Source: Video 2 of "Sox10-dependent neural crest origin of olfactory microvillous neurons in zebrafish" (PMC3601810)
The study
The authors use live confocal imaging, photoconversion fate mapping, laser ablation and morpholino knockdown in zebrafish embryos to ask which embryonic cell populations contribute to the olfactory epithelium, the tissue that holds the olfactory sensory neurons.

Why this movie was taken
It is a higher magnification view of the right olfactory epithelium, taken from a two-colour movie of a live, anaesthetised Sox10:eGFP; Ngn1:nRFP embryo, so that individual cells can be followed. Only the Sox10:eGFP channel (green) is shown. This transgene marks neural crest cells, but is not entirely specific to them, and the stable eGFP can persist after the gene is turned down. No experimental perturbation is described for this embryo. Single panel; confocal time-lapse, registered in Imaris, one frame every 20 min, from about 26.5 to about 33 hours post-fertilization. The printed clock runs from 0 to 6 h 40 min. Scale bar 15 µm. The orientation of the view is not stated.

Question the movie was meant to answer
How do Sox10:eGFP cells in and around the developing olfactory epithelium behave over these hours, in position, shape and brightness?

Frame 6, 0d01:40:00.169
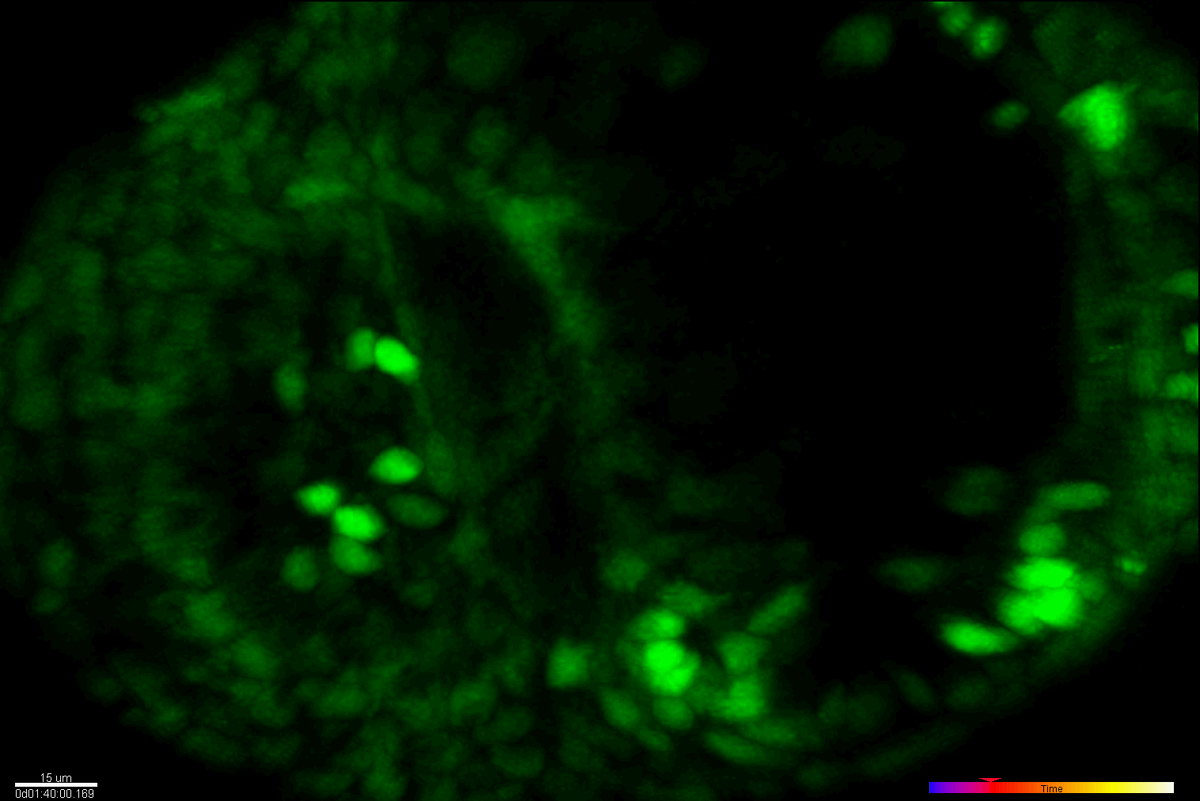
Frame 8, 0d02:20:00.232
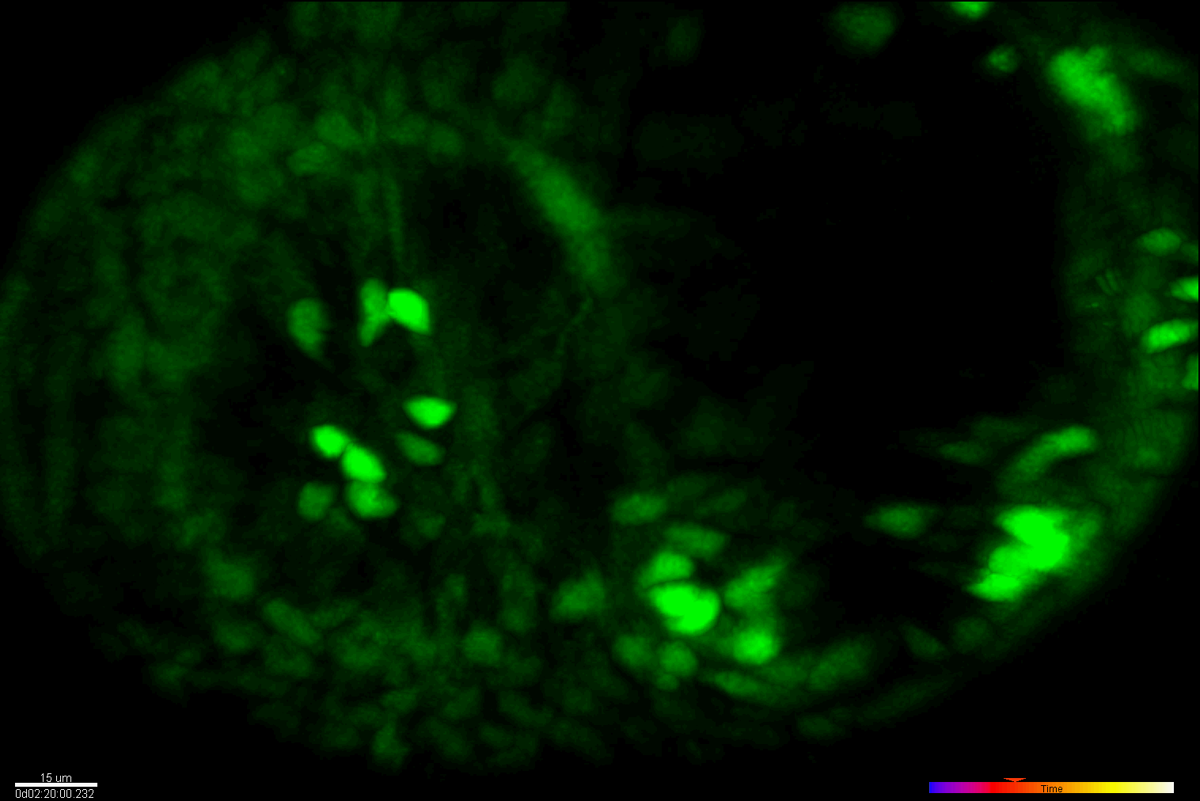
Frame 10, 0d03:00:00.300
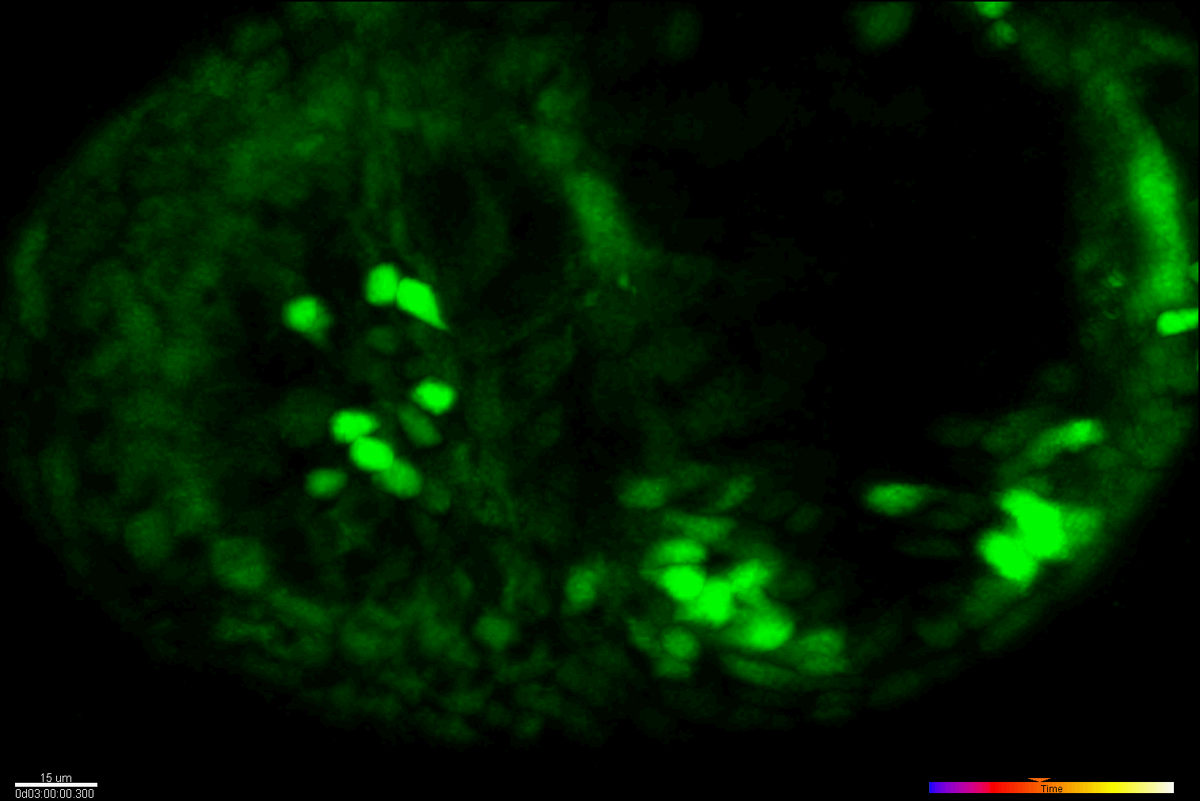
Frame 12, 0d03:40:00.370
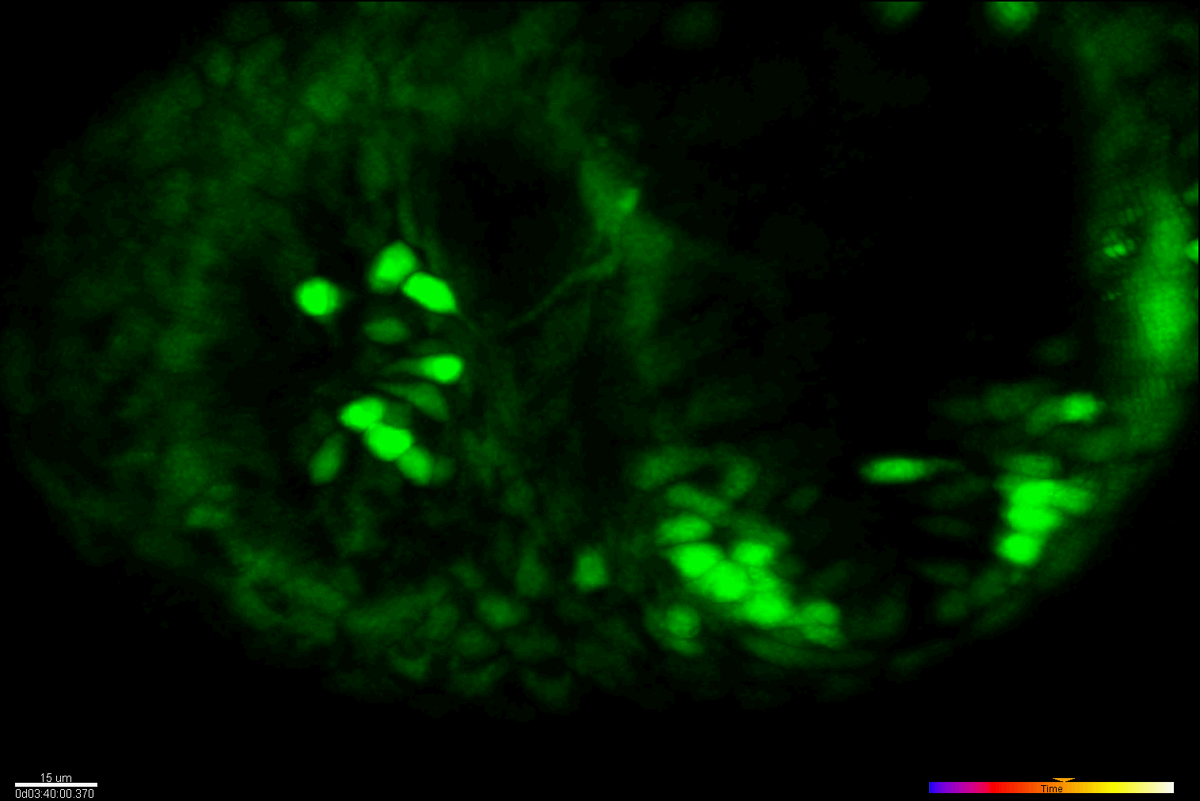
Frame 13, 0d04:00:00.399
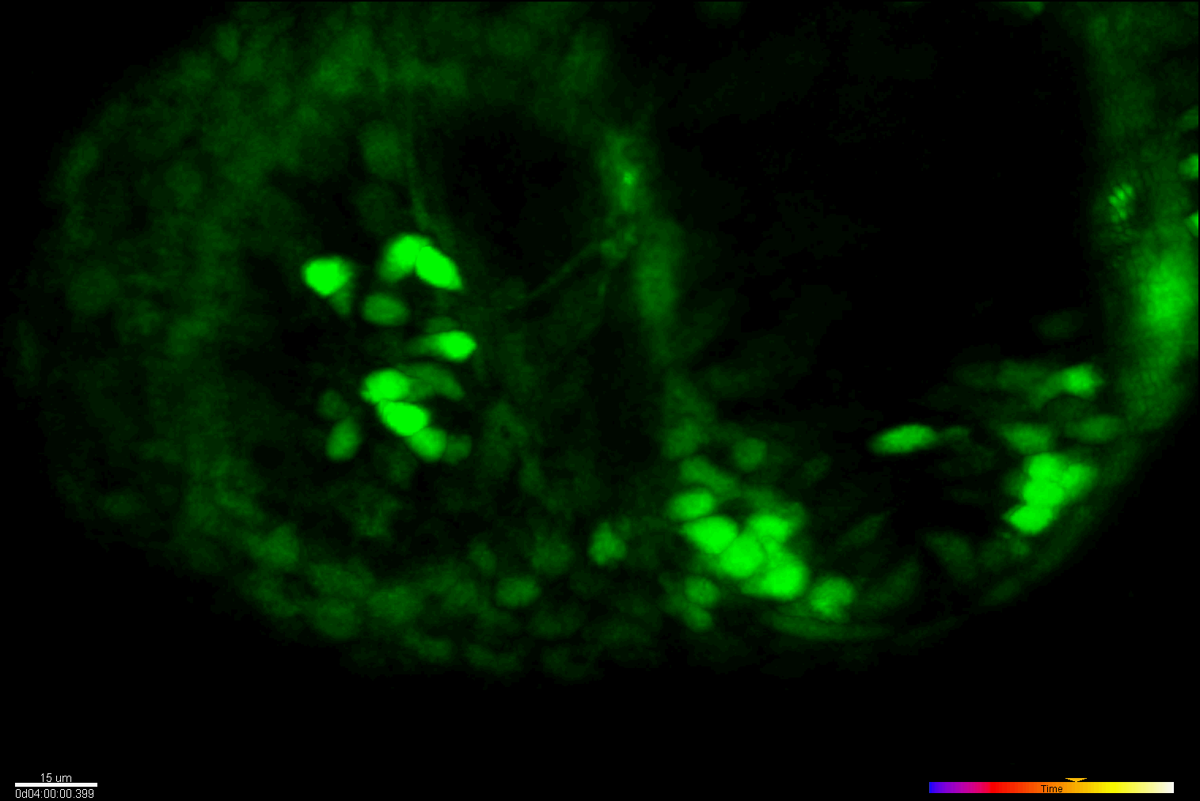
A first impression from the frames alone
A labelled border cell spreads at the site where the strand later meets the brain. Seen: the bright cell at the brain border becomes angular at frames 5-6 and lengthens along the border. By frames 9-11 it is broad, with a corner pointing into the gap. The strand becomes distinct from frames 8-12 and reaches the border close to this corner, where branches and later a loop appear. Established: crest-derived olfactory ensheathing glia accompany olfactory axons. Inference: a crest or glial cell may mark or prepare the axon entry point before the bundle is conspicuous. The reverse order is possible, because thin axons may have been present but too dim to see.

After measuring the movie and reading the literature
Labelled cell reaches smell-nerve fibres already present
In one live fish embryo, on both sides of the head, a bright cell slid down the narrow gap between nose and brain toward the spot where nerve fibres reach the brain, but fibre-like signal was already at that spot, so this cell did not arrive first to mark it.

Between nose and brain in this embryo runs a narrow cleft in which Sox10:eGFP cells move while olfactory axons cross it. The first reader saw a bright border cell become angular and broaden where a strand later meets the brain, and asked whether it prepares the entry point. No axon or glial marker, depth, second embryo or ablation is available, so cause cannot be tested here; the order of events can.

The shape change is real, but it is mainly movement. After removing about 39 µm of drift, the cell's centre goes from 16 to 35 µm along the border between frames 5 and 11, toward a junction at 44-47 µm. Part of the lengthening is merging with a dim neighbour.

Fibre-like signal is there first, on 2 of 2 sides of one embryo. On the right, lines in the strand direction beat 17 of 17 other directions in frames 4-7 (narrowly in frame 4) and in none of frames 1-3, when the bright cell is still about 25 µm short at frame 5. On the left, specks at the later entry site exceed both border controls in frames 5-9, before the bright cell descends at frames 10-11. Frames 1-4 on the left are unclear.

Three results cut the other way. A second, dim labelled cell already abuts the right junction at frame 1, before a strand is detectable, so this movie alone cannot exclude a role for that cell. At frames 13-14 bright signal lies both dorsal and ventral to the junction, so whether the bright cell passed or stayed is about even. The left cell straddles the site and does not clearly leave. The line test also misses at frames 10 and 16.

Other evidence favours axons first. Figure 5A shows a thick, dorsally turned OMP:RFP bundle at 29 hpf, about frames 8-9 here and invisible in this channel. Published imaging puts axon tips at the brain wall before this movie starts. foxd3 mutants, lacking crestin-positive crest at this interface at 32 hpf, have no significant change in bundle length. Crest cells in a dorsoventral column in the nasal cavity at 29 hpf are shown by photoconversion in Figure 2, and crest at the nose/brain interface in PMC11666240, the nearest paper opened.

The entry-marker reading of the bright cell is therefore not supported. What is left is small: the timing of one moving, crest-like cell against pre-existing fibre-like signal, in one embryo. It is low in Ngn1:nRFP at first, so it is not then an ingressing neuron; whether it is mesenchyme or early glia is untested, and the reporter is not crest-specific.

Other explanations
(a) The bright cell marks or prepares the entry point before axons (first reader): about 3%. For: its corner coincides with the junction. Against: fibre-like signal first on 2 of 2 sides; 29 hpf bundle; early axon contact; foxd3 mutants that lose crestin+ crest at the interface at 32 hpf show no significant change in axon-bundle length at 28 or 36 hpf, and the brain membrane opens as axons arrive.
(b) The resident DIM border cell marks the site: about 5%. For: it abuts the junction from frame 1, before a detectable strand. Against: unlabelled axons are expected there earlier and the foxd3 result. This movie alone cannot exclude it.
(c) Two cells: the bright one stays near 27-41 µm and fades or is covered by fibres, while the dim cell moves ventrally: about 40%. For: two bodies in frames 1-5 and signal at both places in frames 13-14. Against: fairly continuous diagonal track; the upper signal looks fibrous. Axon-first order for the bright cell holds either way.
(d) Early olfactory ensheathing glia arriving on existing axons: about 25%. For: OECs are crest-derived and Sox10+; left cell lingers at the specks. Against: no marker; a smooth body lies beyond the junction on the right.
(e) Drift, tilt or projection explains the movement: about 10%. For: 39 µm drift, ventral tissue lost from view. Against: motion persists relative to the junction, and on both sides.
(f) Ingressing neuron: under 5%.

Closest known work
Nearest, opened: PMC11666240. Same: live imaging 16-32 hpf of sox10-labelled crest populating the OP/forebrain interface (dorsally 8/10, ventrally 4/10 control placodes); axons exit, turn dorsally between the membranes, and the brain membrane opens as they arrive; foxd3 mutants have normal bundle length. Left as new: the timing of one dorsal-to-ventral moving cell relative to fibre-like signal at the junction, in one embryo.
PMC5561127 (opened): axon tips at the entry site early, entry by 26 hpf; does not time a crest cell against it in the passages read.
PMC6362287 (opened): spinal dorsal root pioneer axons enter before crest cells; same order, different nerve.
PMC3711043 (opened): mouse Sox10 is required for ensheathing-glia differentiation and olfactory axon targeting; concerns glia on the nerve, not a border cell in fish.
PMC5749950 (opened): sox10:eGFP+ OE neurons backtrack to placode, so the reporter alone does not prove crest.
PMC7044464: search listing only. Harden 2012 and Torres-Paz & Whitlock 2014: seen only as citations.

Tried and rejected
Raw positions: rejected, 39 µm drift. Sato ridge map: too noisy at frames 4-7. Locally normalised line filter: control higher through quantisation noise; replaced by orientation tests in one window. Untargeted left speck detector: locked onto other cells until frame 11; replaced by fixed ROI with dorsal and ventral controls. Checks crops missed the right border; replaced by template-matched crops. Video 1 as a replicate: same embryo. Red at the cell after frame 9: overlap. My earlier, firmer claim that the cell passes the junction and leaves was narrowed after a check.

